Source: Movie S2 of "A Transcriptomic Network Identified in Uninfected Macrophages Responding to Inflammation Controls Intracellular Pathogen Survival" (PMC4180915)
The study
The authors examine how Kupffer cells (KCs), the resident macrophages lining the liver sinusoids, respond in living mice to the intracellular parasite Leishmania donovani, comparing cells that contain parasites with neighbours that do not, by intravital imaging and gene expression profiling.

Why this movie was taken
It records KCs in real time when parasites are given through a tail vein catheter. The mouse is an anaesthetised (LysM-Cre × mT/mG)F1 animal: KCs carry membrane GFP (green) and the liver sinusoids are red. The injected L. donovani amastigotes express tdTomato and are also red, so parasites and sinusoids share a colour. The paper does not explain the pale cyan-white spots. Single panel, 3D rendering of two-photon z stacks (20–35 µm deep, about 2 µm steps), one stack roughly every 15–30 s. The printed clock runs from 00:00:00 to 00:20:22, read as about 20 min; the moment of injection is not marked in the two frames checked. Grid: 1 unit = 7.56 µm.

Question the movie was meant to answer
How do KCs and injected amastigotes interact in the living liver, and over what time?

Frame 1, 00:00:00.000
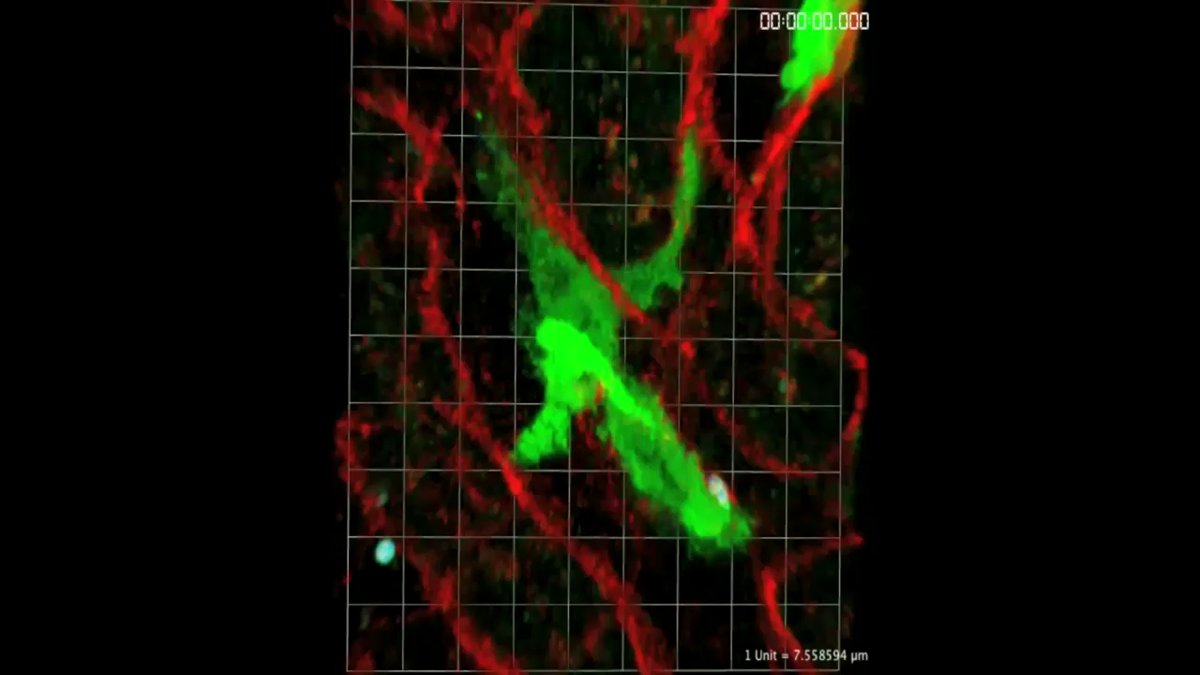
Kupffer cells act as the liver's fixed filter. They sit inside the sinusoids, anchored to the endothelium, where slow blood flow brings particles within reach of their scavenger, complement and other uptake receptors. In this mouse, LysM-Cre switches myeloid cells from membrane tdTomato to membrane GFP, while the sinusoid walls keep tdTomato and outline the branching channels; the dark areas between them are probably hepatocyte plates. The experiment asks how these macrophages meet and capture amastigotes arriving in the blood, and how quickly.

At time zero the central GFP-positive Kupffer cell material is spread along the vessel network, extending roughly 60 µm with arms that follow sinusoid walls and enter branches, which would expose a large membrane area to passing blood. A compact, intensely labelled body meets a much fainter upper sheet at a sharp border. The sheet has its own darker round patch, about 3–4 µm across, perhaps a nucleus, so these may be two overlapping cells rather than body and lamella of one. Another strongly labelled cell occupies a neighbouring sinusoid.

No parasite can be identified yet. Two pale bodies, about 3 µm across, one against the Kupffer cell's far end and one away from it, are amastigote-sized, but similar pale bodies lie beside Kupffer cells in this study's movie of uninfected mice. They are therefore probably autofluorescent deposits; stellate cells, for example, are strongly autofluorescent (PMC2837408).

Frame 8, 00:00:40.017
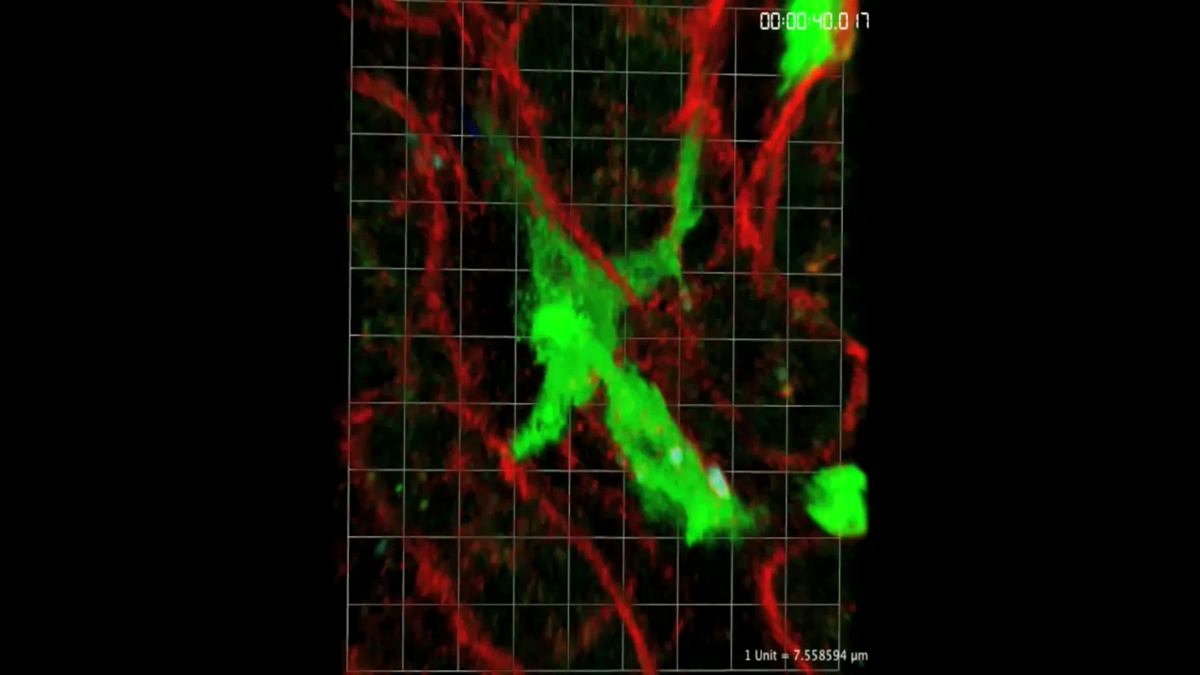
The Kupffer cell holds its post while its membrane keeps working. Over 40 s its long arms stay along the same sinusoid walls, but the thick body becomes rounder and the far end pushes out a short point. This suggests actin-driven ruffling over a fixed anchorage, although a small shift in depth could account for part of it.

A rounded GFP-positive cell, at least 8 µm across, appears beside the Kupffer cell's far end between 20 and 40 s. LysM-Cre also marks neutrophils and monocytes, so it is probably a leukocyte carried in by blood and slowed there; its compact shape and sudden arrival do not suit a spread, resident Kupffer cell.

The pale body at the Kupffer cell's margin stays put, and a smaller one appears within the cell's outline by 20 s and remains, whereas the one away from the cell is not visible at 40 s. Bodies that keep their place, or drop out for a single stack, suit fixed autofluorescent deposits and small depth shifts better than parasites being caught.

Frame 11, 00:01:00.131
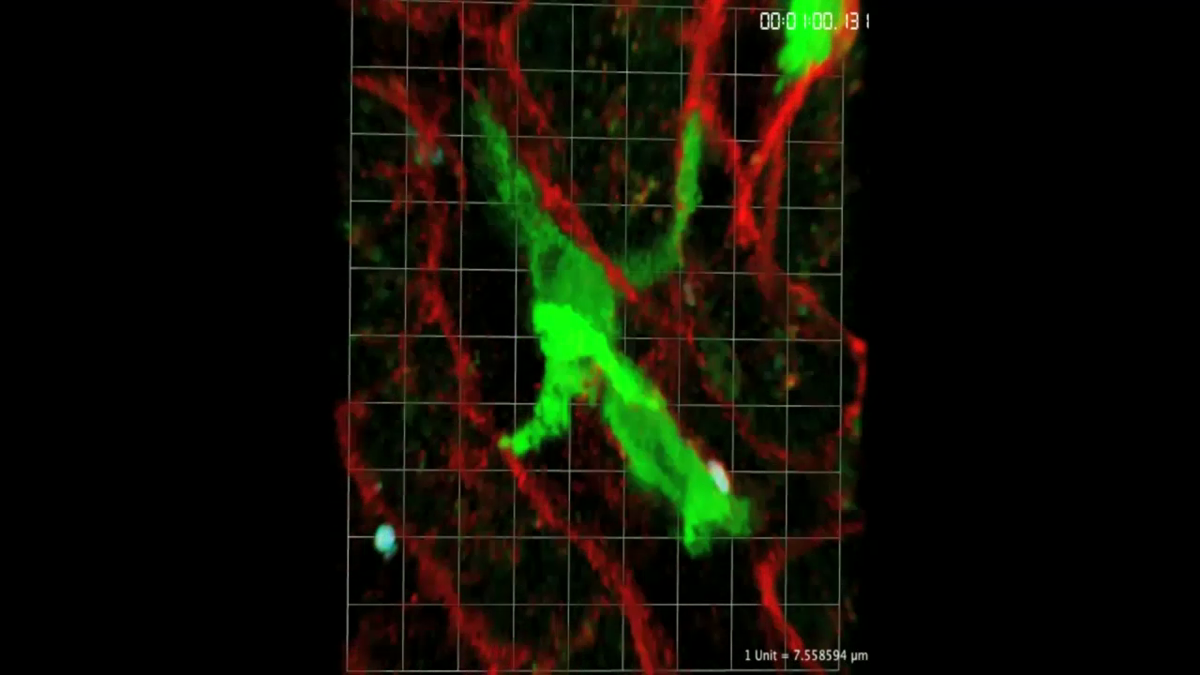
The rounded GFP-positive cell is no longer visible after 20 s, while the Kupffer cell stays at its post, which supports reading the visitor as a mobile, blood-borne leukocyte. Its departure cannot be timed: it sat at the edge of the imaged volume, and one body within the Kupffer cell's outline vanishes in the same stack, so a brief depth shift could hide either. Flow may have carried it on, or it may sit just out of view.

The Kupffer cell keeps its arms along the same sinusoids, but its lower sheet now shows thinner and thicker bands and the far end has broadened. Its upper arm is also clearer, so membrane remodelling and a small depth shift may both contribute.

The pale body at the cell's margin is still held after a minute, whereas the smaller one within its outline is not visible. The pale body beside the distant sinusoid wall is back in exactly its starting place relative to the marginal one, about 46 µm away. It therefore never left, and nothing here suggests particles streaming past in the blood.

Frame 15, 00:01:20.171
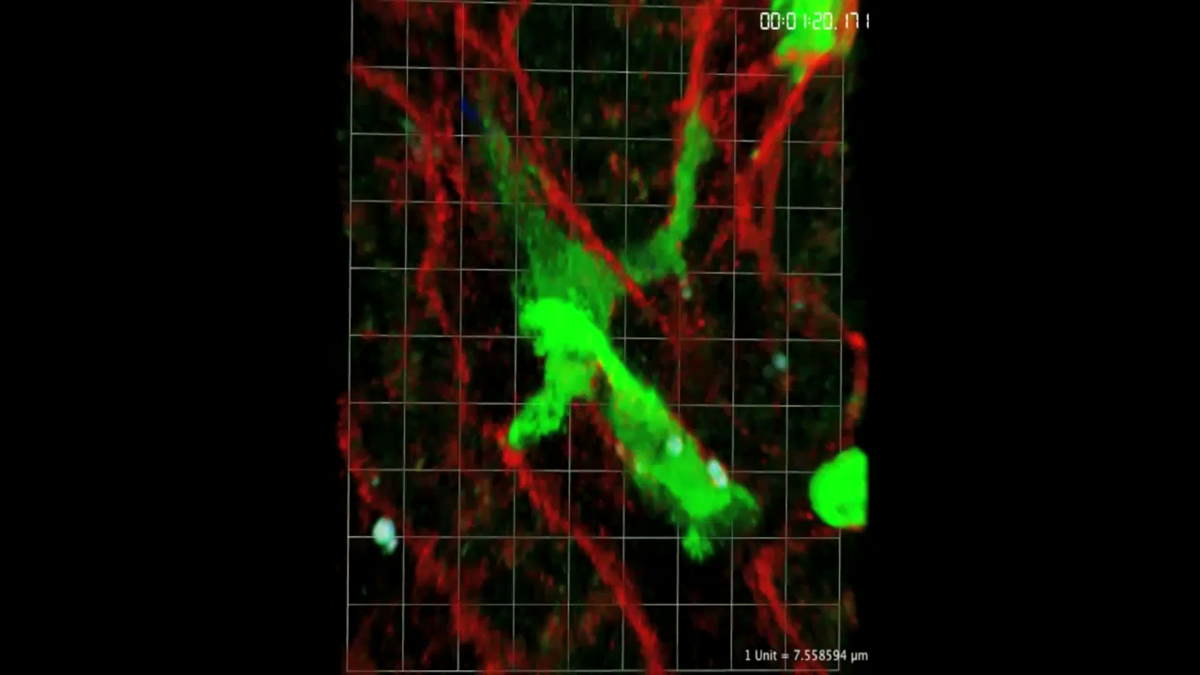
A rounded GFP-positive cell is again at the imaged edge beyond the Kupffer cell's far end, about 9 µm tall and cut off by the border. Its size still fits a neutrophil or monocyte. The same leukocyte may have lingered just out of view, or a second one may have stopped there, so neither its path nor its speed can be read from these stacks.

The Kupffer cell stays anchored while its edges remodel. Its far end now carries a small ragged knob and a thin curved flap, probably actin-driven ruffles sampling the sinusoid.

The marginal pale body and the one near the distant sinusoid wall keep their places. The body within the Kupffer cell's outline, about 2 µm across, is visible again exactly where it was at 40 s relative to the marginal one. It is the same body back in view, so its absence at 1:00 was a change of depth rather than release or digestion. It may lie above, below or inside the cell, and neither parasite identity nor engulfment is established.

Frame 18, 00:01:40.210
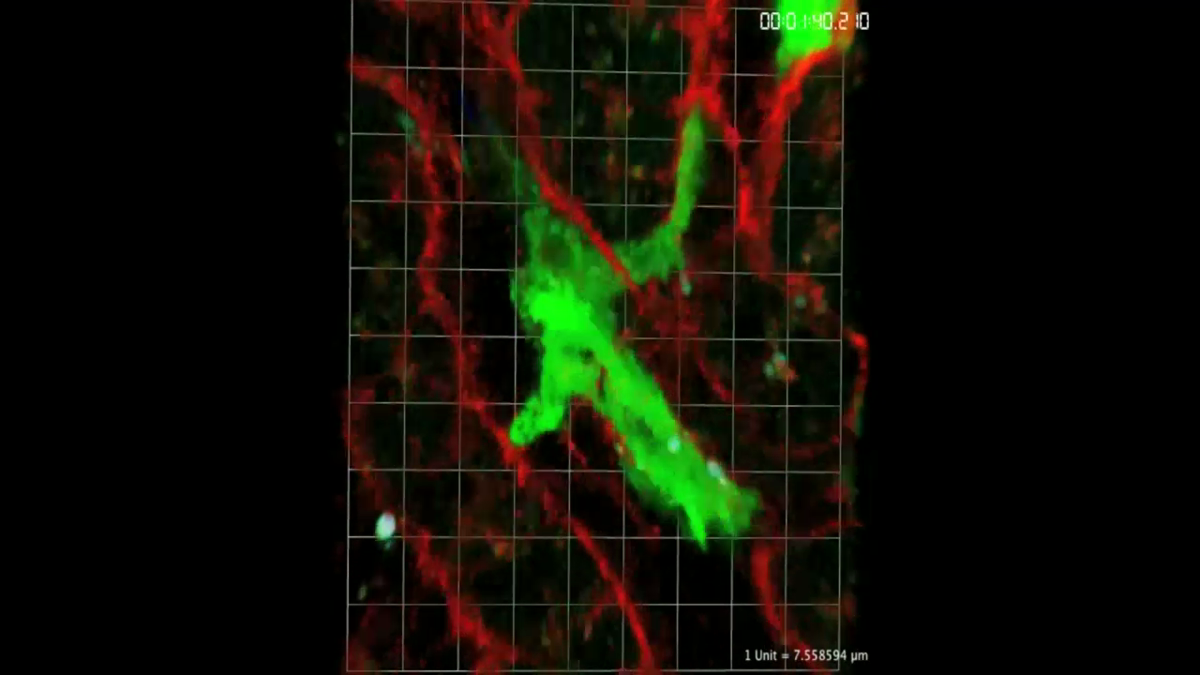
The Kupffer cell keeps reshaping its far end while its arms stay along the same sinusoids. Over 20 s, a pointed projection and a broad lobe replace the ragged knob and curved flap. Rapid turnover there fits actin-driven protrusion and withdrawal, letting an anchored macrophage sample new parts of the channel. In other healthy mice too, Kupffer cell protrusions move actively while the cell body stays still (PMC9525399). The vessel outlines also changed slightly, so some of the difference may come from depth.

The leukocyte at the imaged edge is gone again. The inner pale body is visible this time, so a depth shift is a weaker explanation. These repeated brief visits fit either one cell moving in and out of view or several passing cells.

The marginal, inner and distant pale bodies all hold their places, as fixed autofluorescent deposits would. Dark gaps in the membrane GFP lie near the inner one, but they could be spaces between folds rather than a phagosome. Capture of a parasite is still not shown.

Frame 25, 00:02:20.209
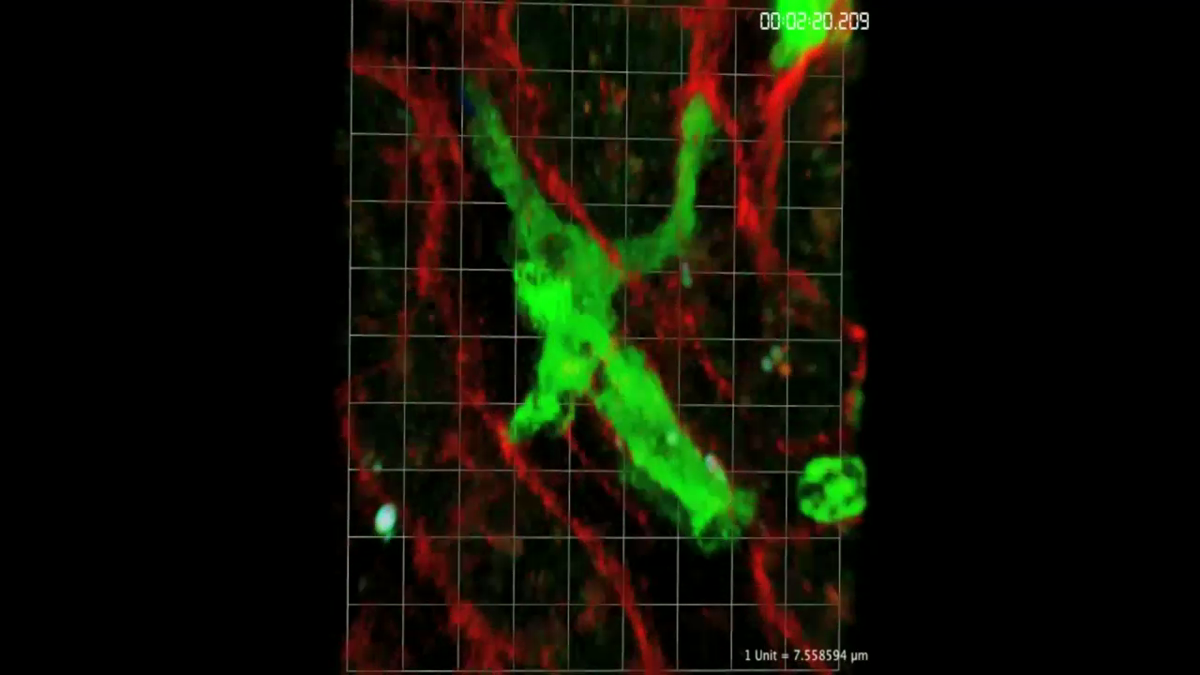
A blood-borne leukocyte has stopped beyond the Kupffer cell's far end, appearing between 2:00 and 2:20. It is round, about 8–9 µm across, and its membrane GFP surrounds several dark patches. Those could be lobes of a neutrophil nucleus, which excludes membrane label, though vacuoles or surface folds would look similar.

The Kupffer cell stays anchored, and its far end has exchanged its pointed projection for a thin, lacy fringe, so ruffling there continues. Its upper arm opposite that end now shows about 15 µm farther along the sinusoid. It was already visible there at 1:00 and nearby vessel walls changed too, so the arm probably came back into the imaged depth rather than growing that fast.

The marginal and inner pale bodies keep their places, as does the one by the distant sinusoid, and similar bodies sit fixed in a probable hepatocyte plate. All behave as autofluorescent deposits of the tissue, so none is good evidence for a parasite. No parasite capture is shown.

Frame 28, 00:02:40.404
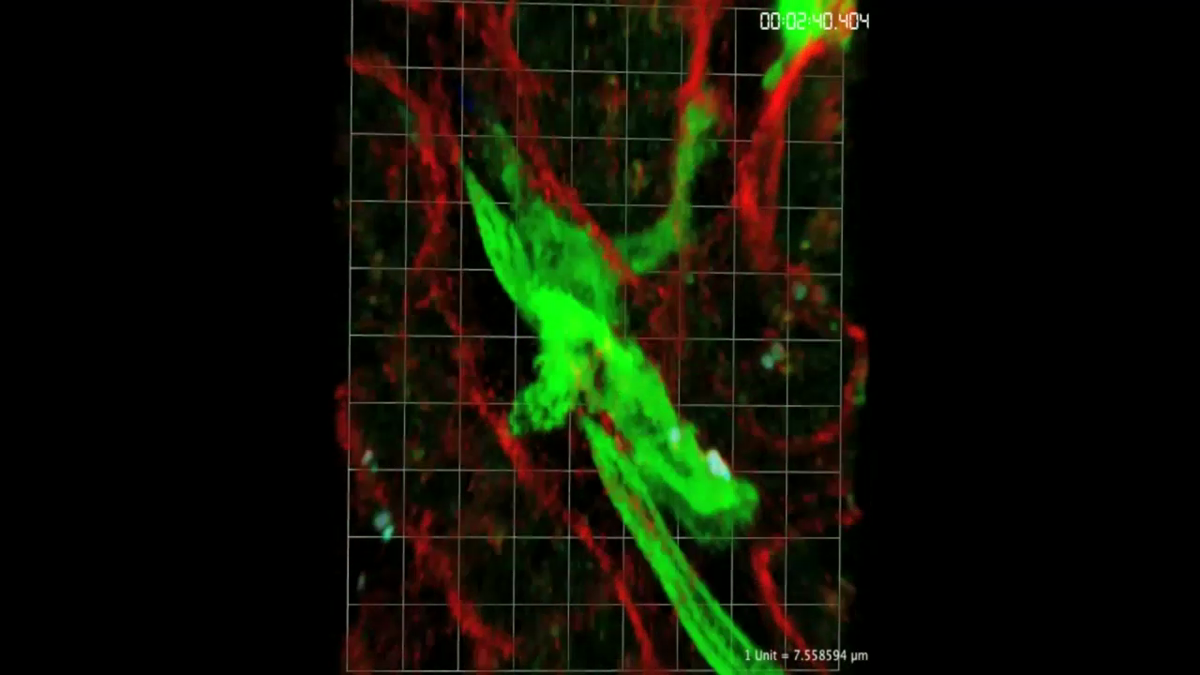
At least one GFP-positive cell is probably sweeping through the sinusoid past the anchored Kupffer cell. A streaked band about 40 µm long now runs from beside the Kupffer cell out of the imaged area, and a shorter tapered one lies along its opposite arm. Neither was there 20 s earlier. Growth at about 2 µm/s is far too fast for actin-driven protrusion, so I read them as leukocytes carried by blood and stretched because they moved during scanning. Their parallel dark lines would fit unlabelled patches drawn out along the path. A single passing cell could have produced both.

The round leukocyte beyond the far end has gone, so its stop was brief; whether it made these streaks is unknown.

The Kupffer cell keeps its post; its far end is blunter, its short side arm lacier and its upper arms fainter, partly perhaps from depth. The marginal pale body looks brighter and slightly longer but stays put, and the inner one also persists. Brightening alone does not show parasite uptake.

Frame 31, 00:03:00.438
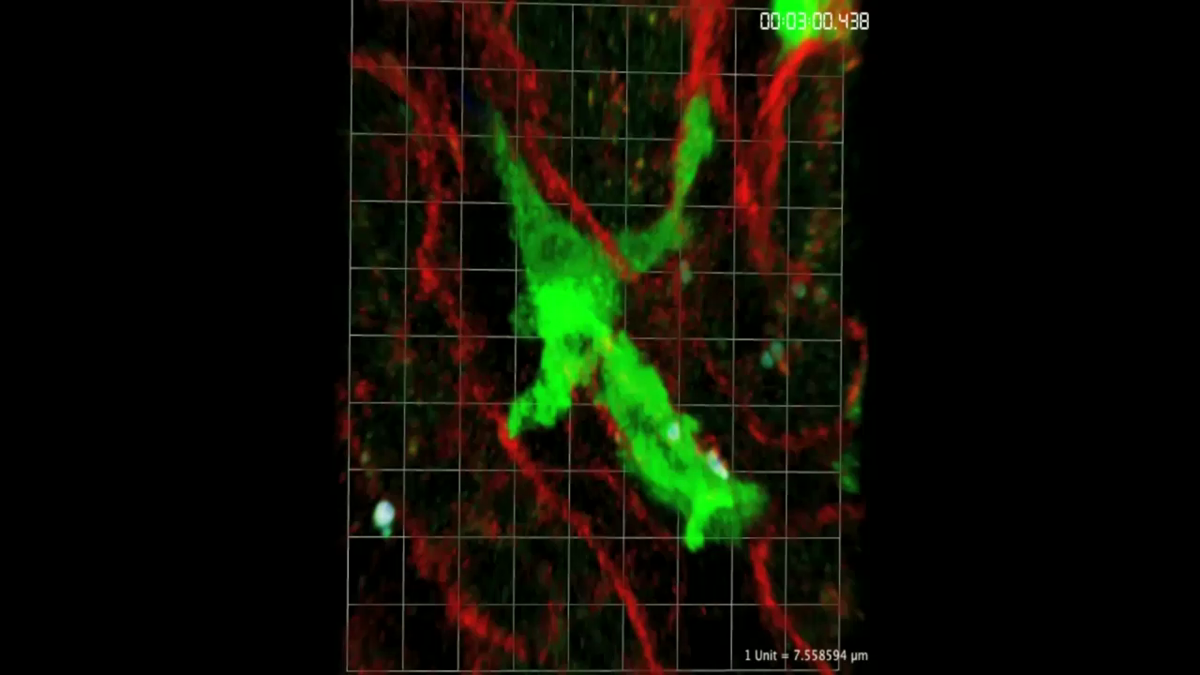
The two streaked bands have both cleared within 20 s, leaving dark, open sinusoid beside the Kupffer cell. Such complete disappearance supports a leukocyte swept past by blood and weakens any reading of the bands as Kupffer cell extensions, though one cell or several remains undecided.

The Kupffer cell was not dislodged. Its short side arm still reaches the opposite sinusoid wall but has changed from lacy to narrower and denser, probably as membrane folds drew together. At the far end, a blunt finger about 5 µm long now points into the channel. It lies largely where a faint sheet lay before, so actin-driven gathering of that sheet is at least as likely as new outgrowth. Nothing shows that the passing cell provoked it.

The marginal and inner pale bodies both hold their places, and the marginal one has lost its extra brightness, so that change was not progressive. Another pale body, well away from the Kupffer cell, has brightened instead. Parasite uptake remains unshown.

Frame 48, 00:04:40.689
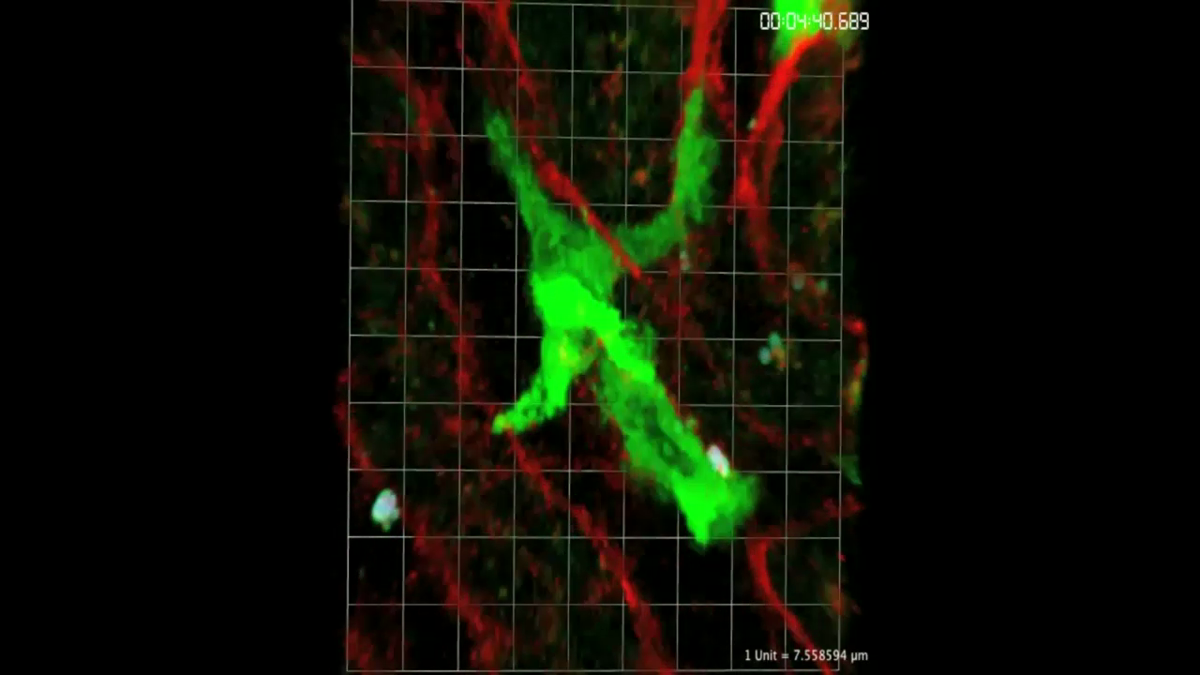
The Kupffer cell keeps its foothold in the same sinusoid branches while redistributing its membrane. From 3:20 to 4:20 dark gaps lengthen in its lower sheet, and by 4:40 the middle of the sheet is thin while the membrane GFP is dense in the body and the far end. There the earlier finger has widened into a wedge. Sheet folds probably drew together, although a depth change could contribute. The short side arm narrows, and in the last 20 s its tip moves about 2–3 µm past the opposite wall's outline, a pace actin-driven protrusion could manage.

A small GFP-positive loop forms on the sheet's margin around 3:20–3:40, then subsides. It could be a ruffle or a phagocytic cup, but no clear cargo was seen entering.

The inner pale body, seen at one place since 0:20 except at 1:00, is not distinct at 4:40, whereas the marginal one persists. As before, this is more likely a depth change than digestion or release. A small GFP-positive object, about 2 by 3 µm, appears only at 4:20 beside a neighbouring sinusoid and could be part of a passing leukocyte. I see no identifiable parasite capture.

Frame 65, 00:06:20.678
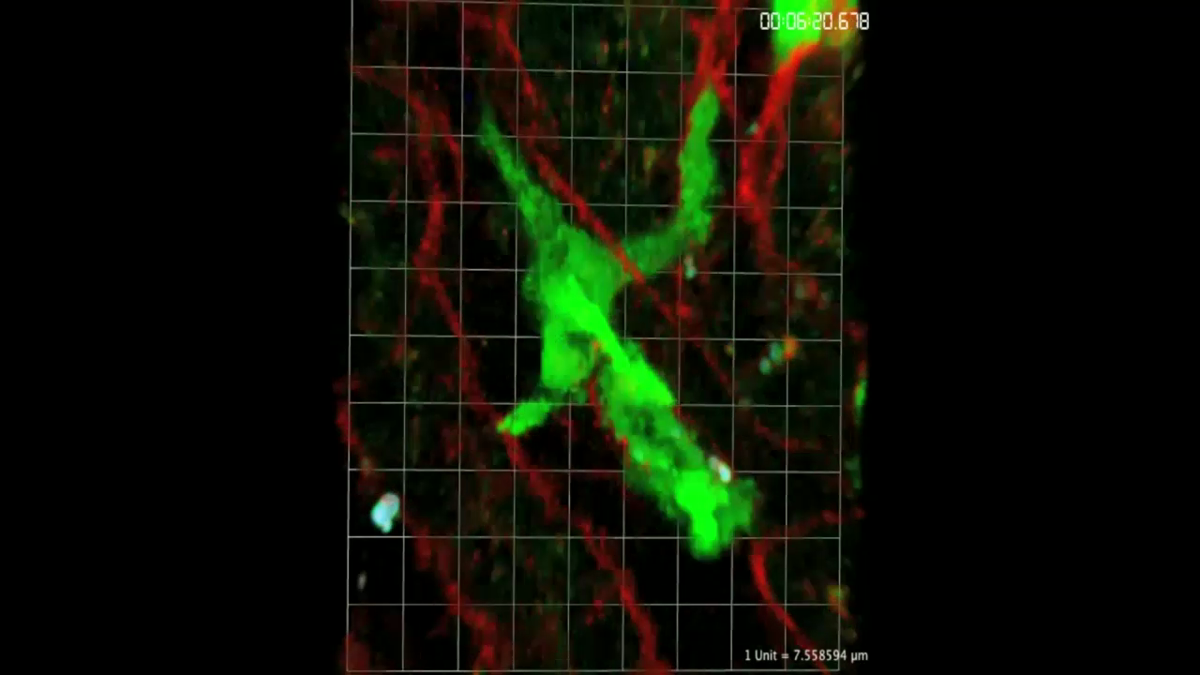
The anchored Kupffer cell keeps shifting membrane between its body and extensions. The GFP-dense body narrows into a ridge along the sinusoid, most sharply in the last 20 s, while the short side arm gains a rounded lobe near its base and the far-end wedge becomes a blunt knob. Actin-driven gathering of folds probably contributes, as may a change in depth. The side arm's tip stays near the opposite wall, so its passage beyond that outline was not sustained growth.

At 5:40 a GFP-positive loop bulges from the upper arm's bend around a small tdTomato-like spot; the loop is gone by 6:00. This could be a brief phagocytic cup, but a ruffle overlapping vessel wall would look the same, and no cargo can be followed inward.

An oval GFP-positive object, roughly 2.5 by 5 µm, appears only at 5:20 near the distant sinusoid, possibly part of a passing leukocyte. The inner pale body is visible again from 5:00 to 5:40 in its old place relative to the marginal one, so it had only dropped out of view. Parasite capture is still unproven.

